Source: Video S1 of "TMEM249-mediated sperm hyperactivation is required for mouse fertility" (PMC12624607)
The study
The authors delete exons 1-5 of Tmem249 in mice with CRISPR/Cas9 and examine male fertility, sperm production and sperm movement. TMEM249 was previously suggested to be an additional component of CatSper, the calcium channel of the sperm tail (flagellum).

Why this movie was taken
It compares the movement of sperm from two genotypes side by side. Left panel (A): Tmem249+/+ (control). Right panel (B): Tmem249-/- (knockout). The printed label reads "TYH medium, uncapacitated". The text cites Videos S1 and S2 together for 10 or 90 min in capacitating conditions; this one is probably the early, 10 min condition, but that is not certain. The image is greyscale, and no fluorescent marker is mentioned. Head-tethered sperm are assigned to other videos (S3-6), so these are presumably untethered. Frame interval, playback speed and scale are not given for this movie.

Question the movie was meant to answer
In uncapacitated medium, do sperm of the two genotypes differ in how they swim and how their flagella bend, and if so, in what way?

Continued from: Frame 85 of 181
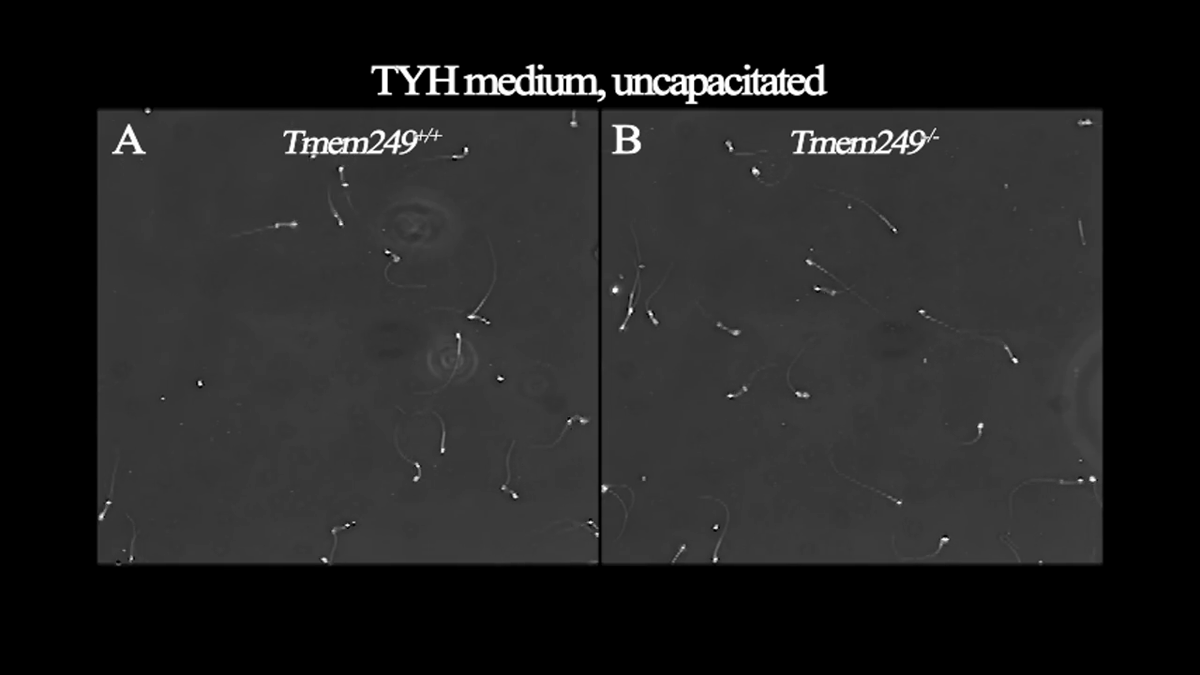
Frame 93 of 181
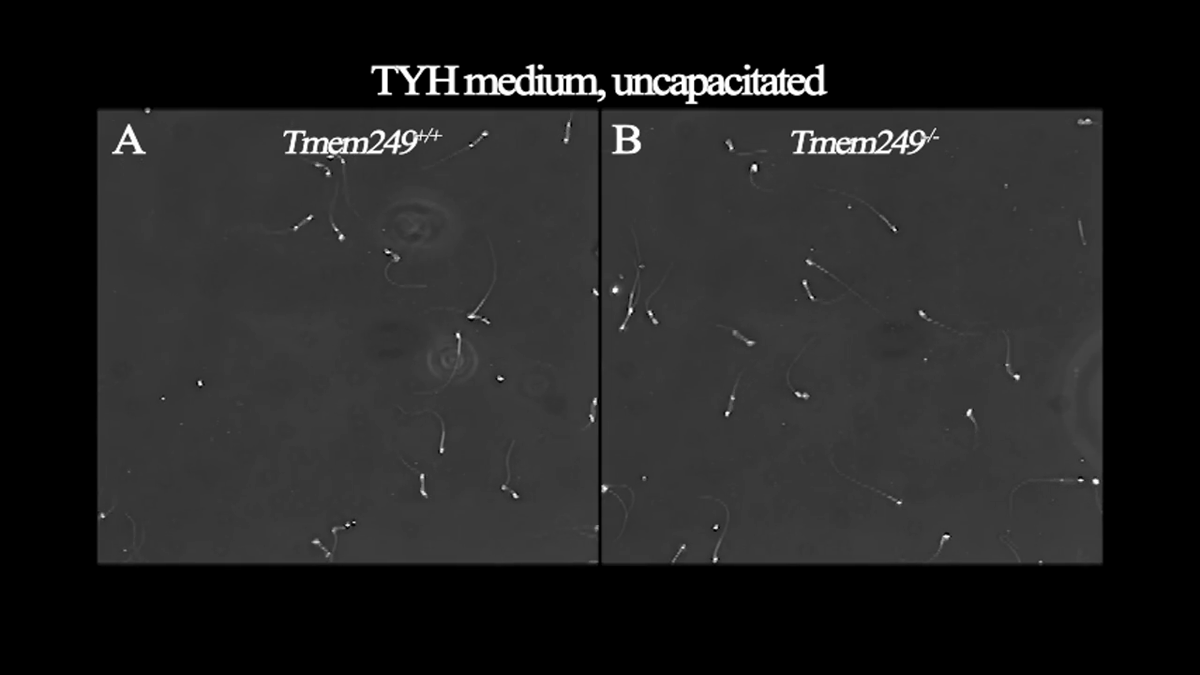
Flagella of both genotypes keep driving forward swimming, and the control heading for the upper edge hints at how one-sided bending can coexist with a steady course. Its head repeatedly hooks to one side of the straight position, yet it advances along much the same line. Its head also blurs for a moment and sharpens again, so it may be rolling or beating out of plane, which would redirect each asymmetric bend; motion blur is an alternative. The downward control from the earlier head-to-head encounter swings its head to both sides and keeps going.

Among knockouts, the wide-arcing cell in the panel's inner part hooks one way, straightens and advances as fast as typical controls, still curving. Its lower neighbour has swung round to downward on its circle. A knockout near the upper edge pivots clockwise about an almost fixed head, its tail sweeping round behind, and another near the lower edge pivots the opposite way. Their motors are probably working against heads held at the glass, so their lack of progress is poor evidence of weak propulsion. TMEM249 loss still shows no clear defect in basal thrust; what differs is the shape of the path.

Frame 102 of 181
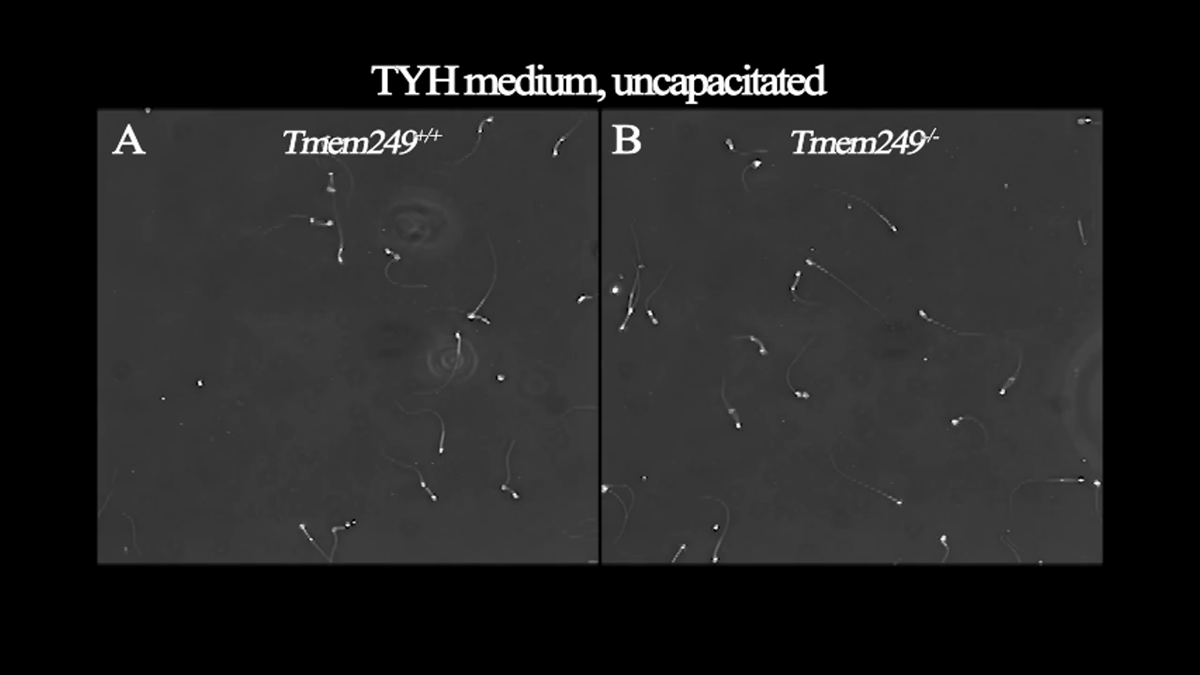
Sperm lacking TMEM249 show some bending to both sides, but unequally. The swimmer near the knockout panel's far side goes from a midpiece hooked one way, through a straighter shape, to a shallower opposite curve as it moves down. The lower inner knockout, also heading down, shows only slight bends. The axoneme therefore still oscillates without TMEM249, while the deeper bend keeps favouring one side and the far-side cell goes on turning clockwise. Its lower partner swings its head from upward to sideways, a further 70° or so round its small circle, moving only a little slower than its neighbours; it has not stalled.

Among controls, the cell nearing the upper edge still hooks mainly one way, while a newcomer from that edge swims steadily downward as its midpiece flexes. The downward and inward-swimming controls beneath the label hold their courses. They cover slightly more net ground than several knockouts, though not more than the wide-arcing one by much; part of that margin arises because a curved path covers less net distance for the same swimming. A modest speed difference remains possible, not shown.

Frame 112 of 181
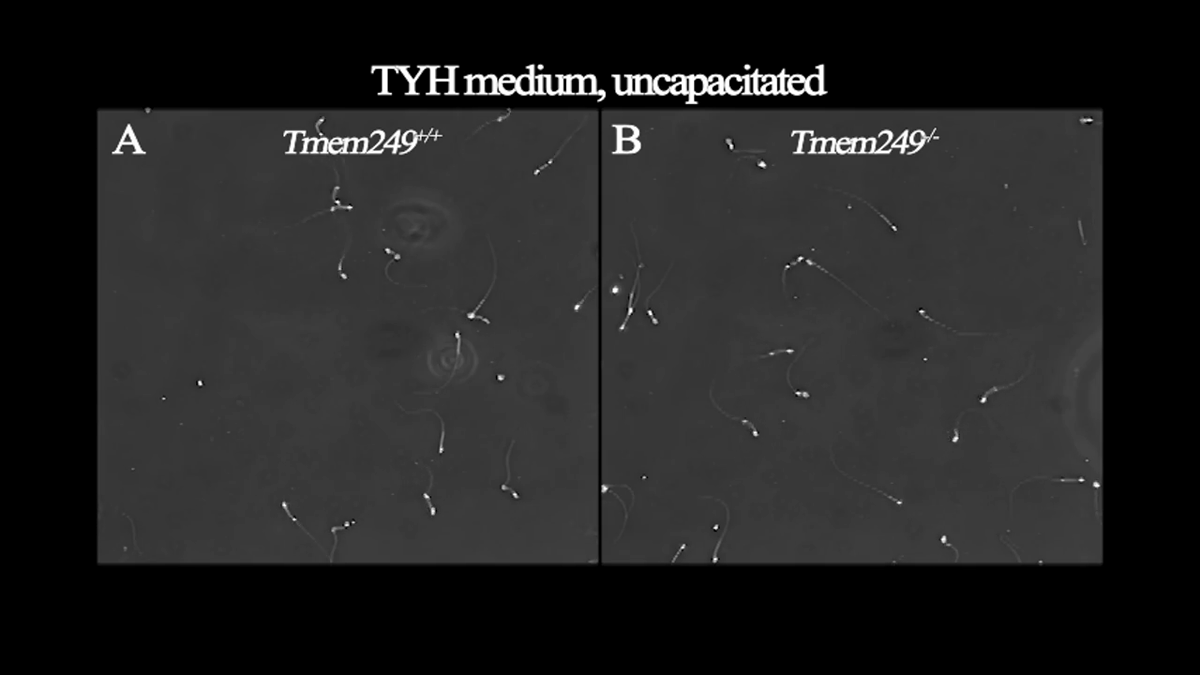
Sperm of both genotypes keep up basal propulsion, and the small control advantage I kept noting nearly disappears for most cells over this interval. The wide-arcing knockout in the panel's inner middle covers about as much ground as the inward-swimming and downward controls; only one lower control, swimming a straight diagonal, clearly outpaces it. That argues against a large thrust cost of losing TMEM249 before capacitation.

The downward control beneath the label swings its head to both sides on a steady course, again fitting alternating bends. Behind it, two other controls bring their heads together and end crossed, still flexing, so any contact has not stalled their motors.

The far-side lower knockout keeps turning the same way: its head, earlier upward and then sideways, now points down, and it is well into its third small circle. A sustained one-sided bias in a cell that does not roll would do this; a tail held at the glass is less likely because the whole cell travels round. Its upper partner has gone from downward to sideways, the next part of a clockwise circle. The traceable controls do not accumulate such turns, apart from one looping cell near their lower edge.

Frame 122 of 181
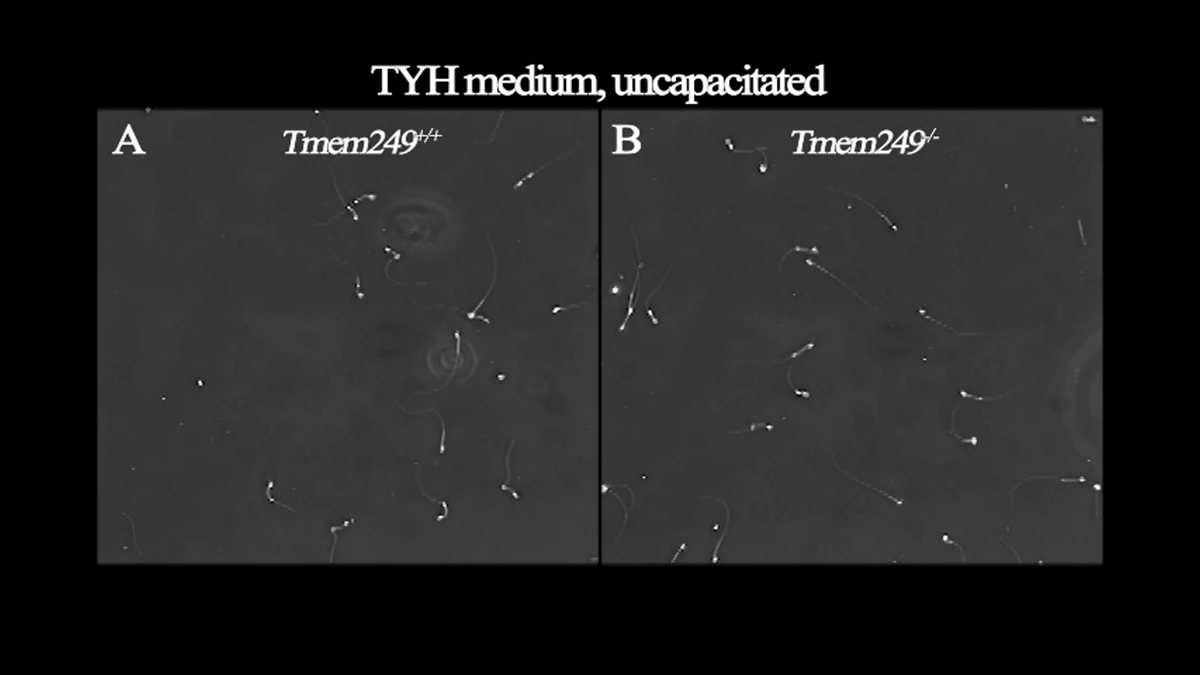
The wide-arcing knockout in the inner middle shows a beat biased to one side: it hooks its head outward, straightens, hooks the same way again and straightens, while its path goes on curving anticlockwise. Its head appears to swing up at the end, but that is the straight phase of a cell that has itself rotated, so I see no deep opposite hook. The hooks fall in nearly every second frame, so the sampling may miss other phases of the beat.

Deep bending is again not specific to knockouts. A control near the lower edge curls into a C, reopens and curls again, yet moves at its usual pace along its own loop. Just before, its hooks had fallen on the other side, so unlike the wide-arcing knockout it changes sides. The two crossed controls swing their heads apart, one sideways and one down, still flexing with their midpieces close together.

A control beside the divider also veers. But among the knockouts turning is the rule: the far-side upper cell goes from sideways toward upward and its lower partner from downward to sideways, in opposite senses. Speeds overlap, with the fastest controls slightly ahead.

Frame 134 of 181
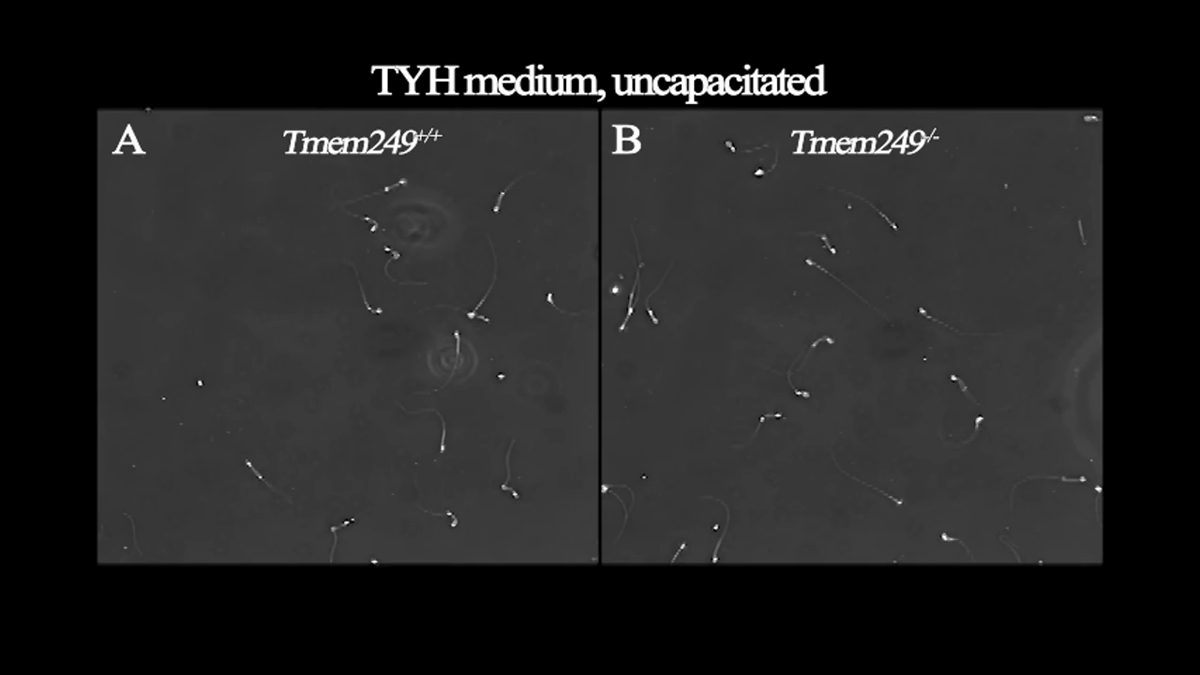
Control sperm show that strong one-sided midpiece bending can still drive good progress. The cell descending near the upper outer side hooks one way, straightens, hooks the same way again and straightens once more, yet gains clear ground on a straight course. The downward control keeps swinging its head to both sides and holds its line. The two crossed controls draw their heads and midpieces apart, so contact did not trap them. The lower-edge control still curls and reopens while moving along its loop at an unchanged pace.

The two far-side knockouts turn in opposite senses, the upper clockwise and the lower anticlockwise, as they have from the start. A shared current is therefore unlikely. In other work, non-rolling mouse sperm circle in the sense set by which side of the head faces the viewer [PMC4354980], so two cells lying on opposite faces with the same beat bias would give this picture. The knockout circling near the still sperm also turns clockwise, from sideways to downward, and two others turn anticlockwise. The fastest controls again outpace the traceable knockouts, but slower controls overlap them, so a modest basal speed deficit remains possible, not established.

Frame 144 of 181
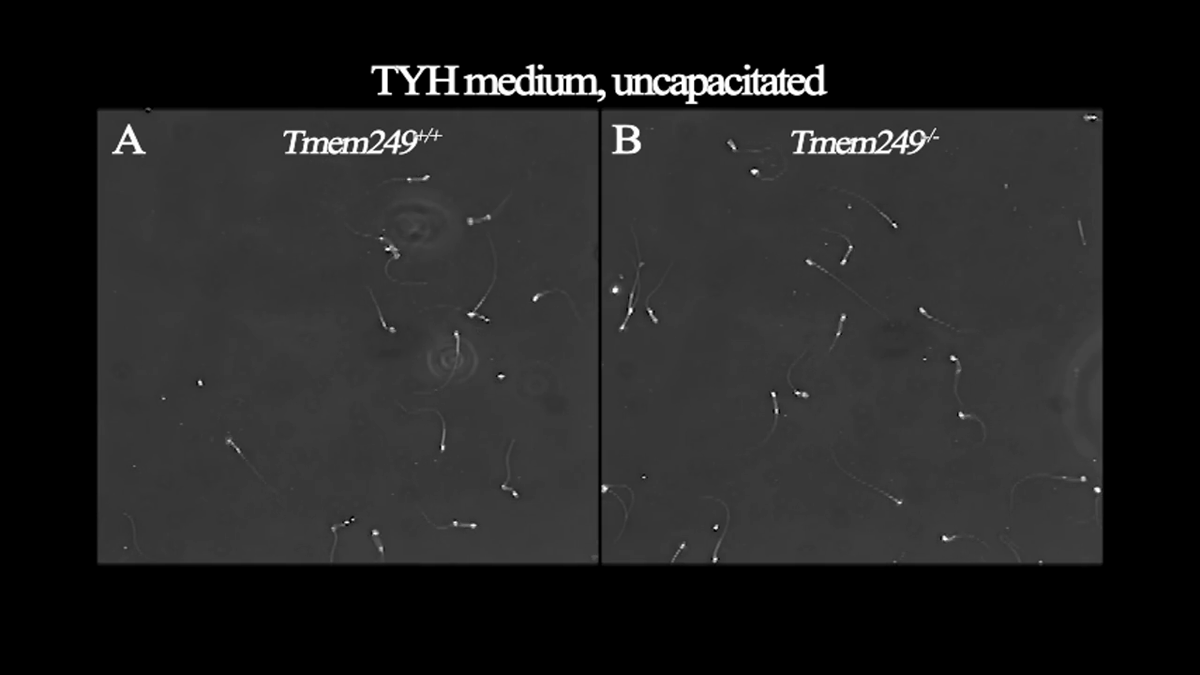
Control sperm again show beats that alternate sides, along with a collision. The upper control arches its head one way, straightens, hooks it the other way and keeps its course, and the downward control does much the same. One of the formerly crossed controls swims into a still, curled sperm and keeps flexing against it; obstruction, not motor failure, probably limits its progress. The lower-edge control continues round its loop, hooking and straightening as it turns toward the panel's inner side.

Knockouts keep swimming, and each continues its own turn. The lower inner cell rotates from sideways to upward, anticlockwise; the one circling near the still sperm continues clockwise; the far-side pair still rotate in opposite senses, the lower about twice as fast. The wide-arcing knockout, hooking mainly toward the outside of its arc, heads upward at control speed. A control beside the divider also veers, but it does not keep one turning sense. With all five translating knockouts turning steadily and most controls holding straight courses, loss of TMEM249 is associated with a real change in path shape here, though one field of view is a small sample.

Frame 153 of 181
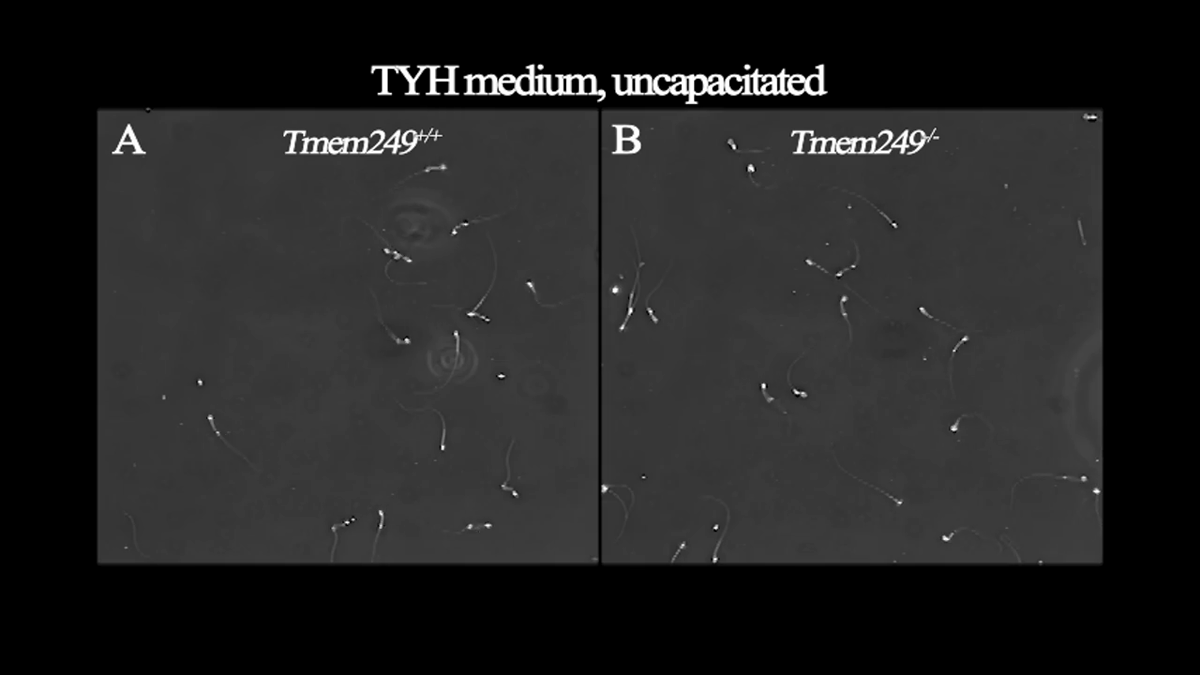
Sperm of both genotypes keep beating and advancing, and the control beside the divider shows that a wild-type cell can also turn while its bend reverses. Its flagellum arches one way, the head briefly blurs and foreshortens, and the tail then curves the other way as the cell veers from sideways to upward. Dynein switching across the axoneme could do this, but the foreshortening makes cell roll a strong alternative. The downward control swings its head to both sides, whereas the upper cell facing inward hooks mainly downward and straightens. The control pressed against the curled sperm now slides slightly past it, so that obstruction was only partial.

Among knockouts, none shows a comparable flip. The far-side pair keep turning in opposite senses, and the cell circling near the still sperm rotates on from downward to sideways, now well over a full circle. The lower inner knockout passes through upward and on anticlockwise. The wide-arcing knockout hooks, straightens and advances upward. The fastest controls lead slightly, but path speeds overlap. Thrust therefore looks largely independent of TMEM249, while turning senses that never flip fit cells that do not roll.

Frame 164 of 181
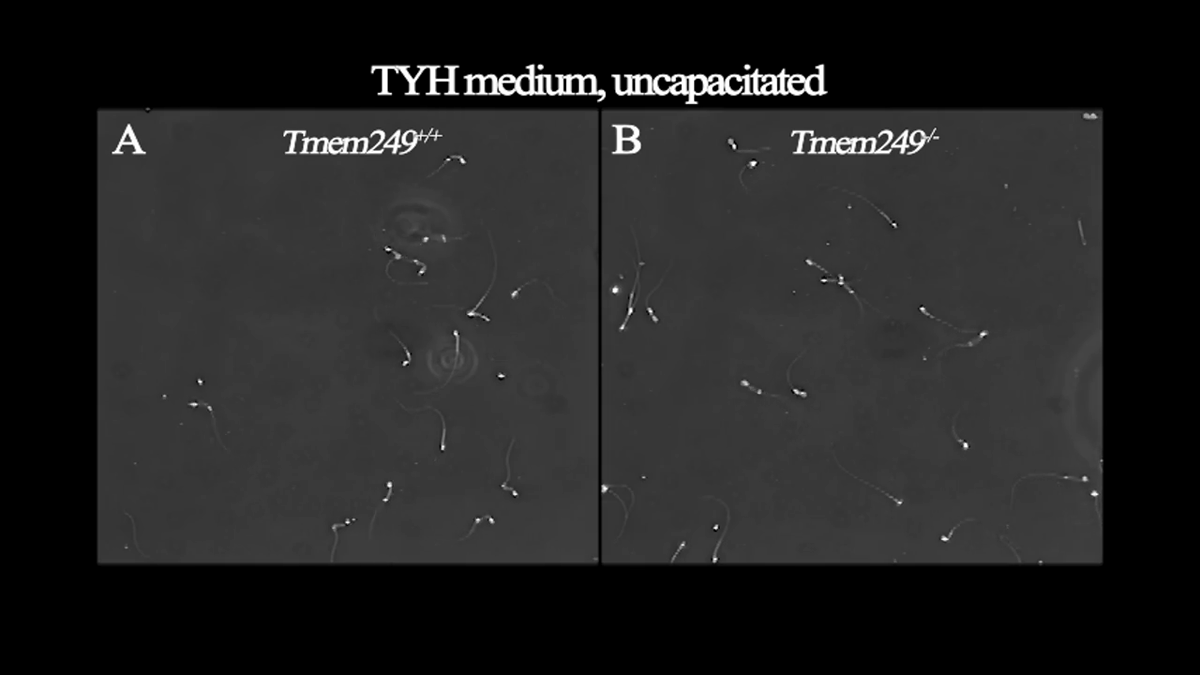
Control sperm again reverse their bends, and heading changes that come with reversal can be temporary. The control that had just veered upward now arches the opposite way and carries its head downward and inward, so that turn was not a sustained bias; dynein switching or cell roll could both account for it. The downward control hooks to one side, straightens, then curls to the other, while the newcomer from the lower edge swings its head both ways as it swims upward.

Among knockouts, two moving cells meet. The wide-arcing one, coming upward, reaches the cell circling near the still sperm; they cross over the still sperm's tail, flexing with heads and midpieces overlapping. Neither stops, so the encounter resembles the controls' earlier passing contacts. The lower inner cell turns on from upward to sideways: this is the same anticlockwise rotation that brought it upward, not a reversal. The far-side pair also continue in opposite senses, the lower one through about a right angle. Persistent turning therefore belongs to all the translating knockouts, not to that pair alone. The fastest controls are still slightly ahead, but speeds otherwise overlap.

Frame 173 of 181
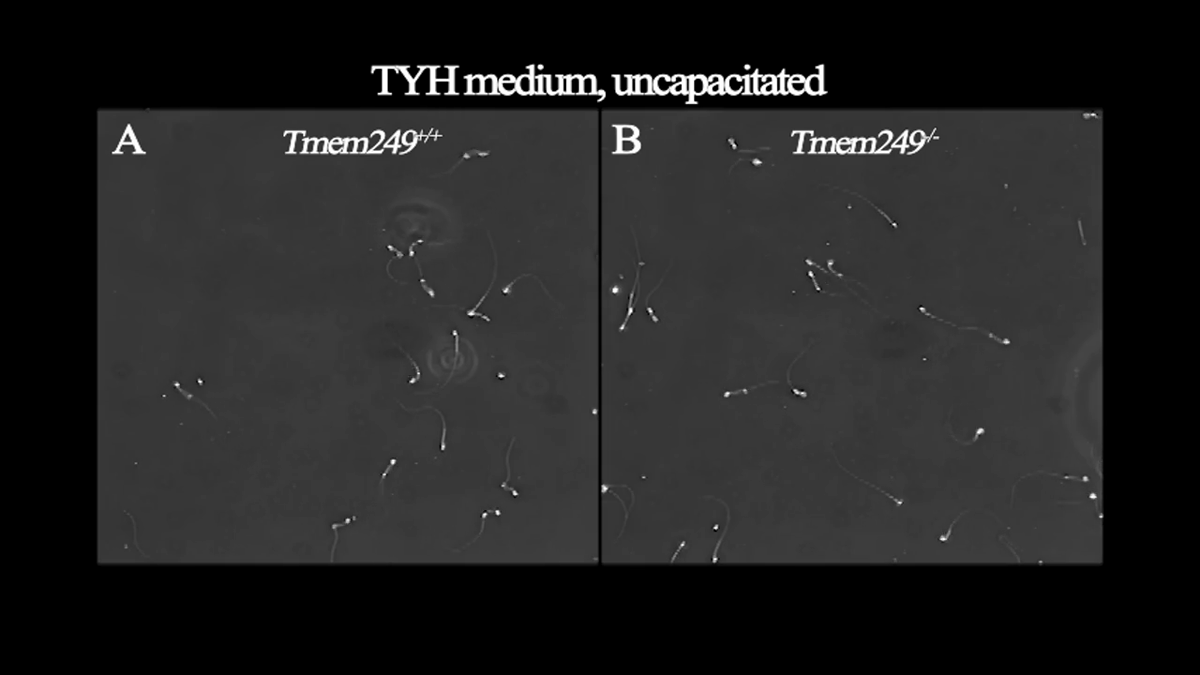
Control sperm are beating at their most balanced here. The downward control curls its head to one side, straightens, swings to the other, then ends curled back the first way, gaining ground on a nearly constant course. The upper control also hooks down, straightens and hooks up as it advances, and the newcomer swimming upward swings its head both ways. Alternating dynein sliding explains these cancelling bends, though cell roll may contribute. The control obstructed by the curled sperm has freed itself and moves on, supporting obstruction rather than motor failure; the one from the upper side now reaches the same curled sperm.

The two knockouts that met have separated and both advance. The wide-arcing one passes over the still sperm's tail, hooking and straightening, its heading still bending anticlockwise, so contact neither stopped nor redirected it. The other continues clockwise toward the still sperm's head. The lower inner knockout swims sideways and on round its circle, and the far-side upper cell advances as it turns. Its lower partner sweeps from downward through sideways to slightly upward. Basal propulsion persists without TMEM249, and every turn keeps its original sense.

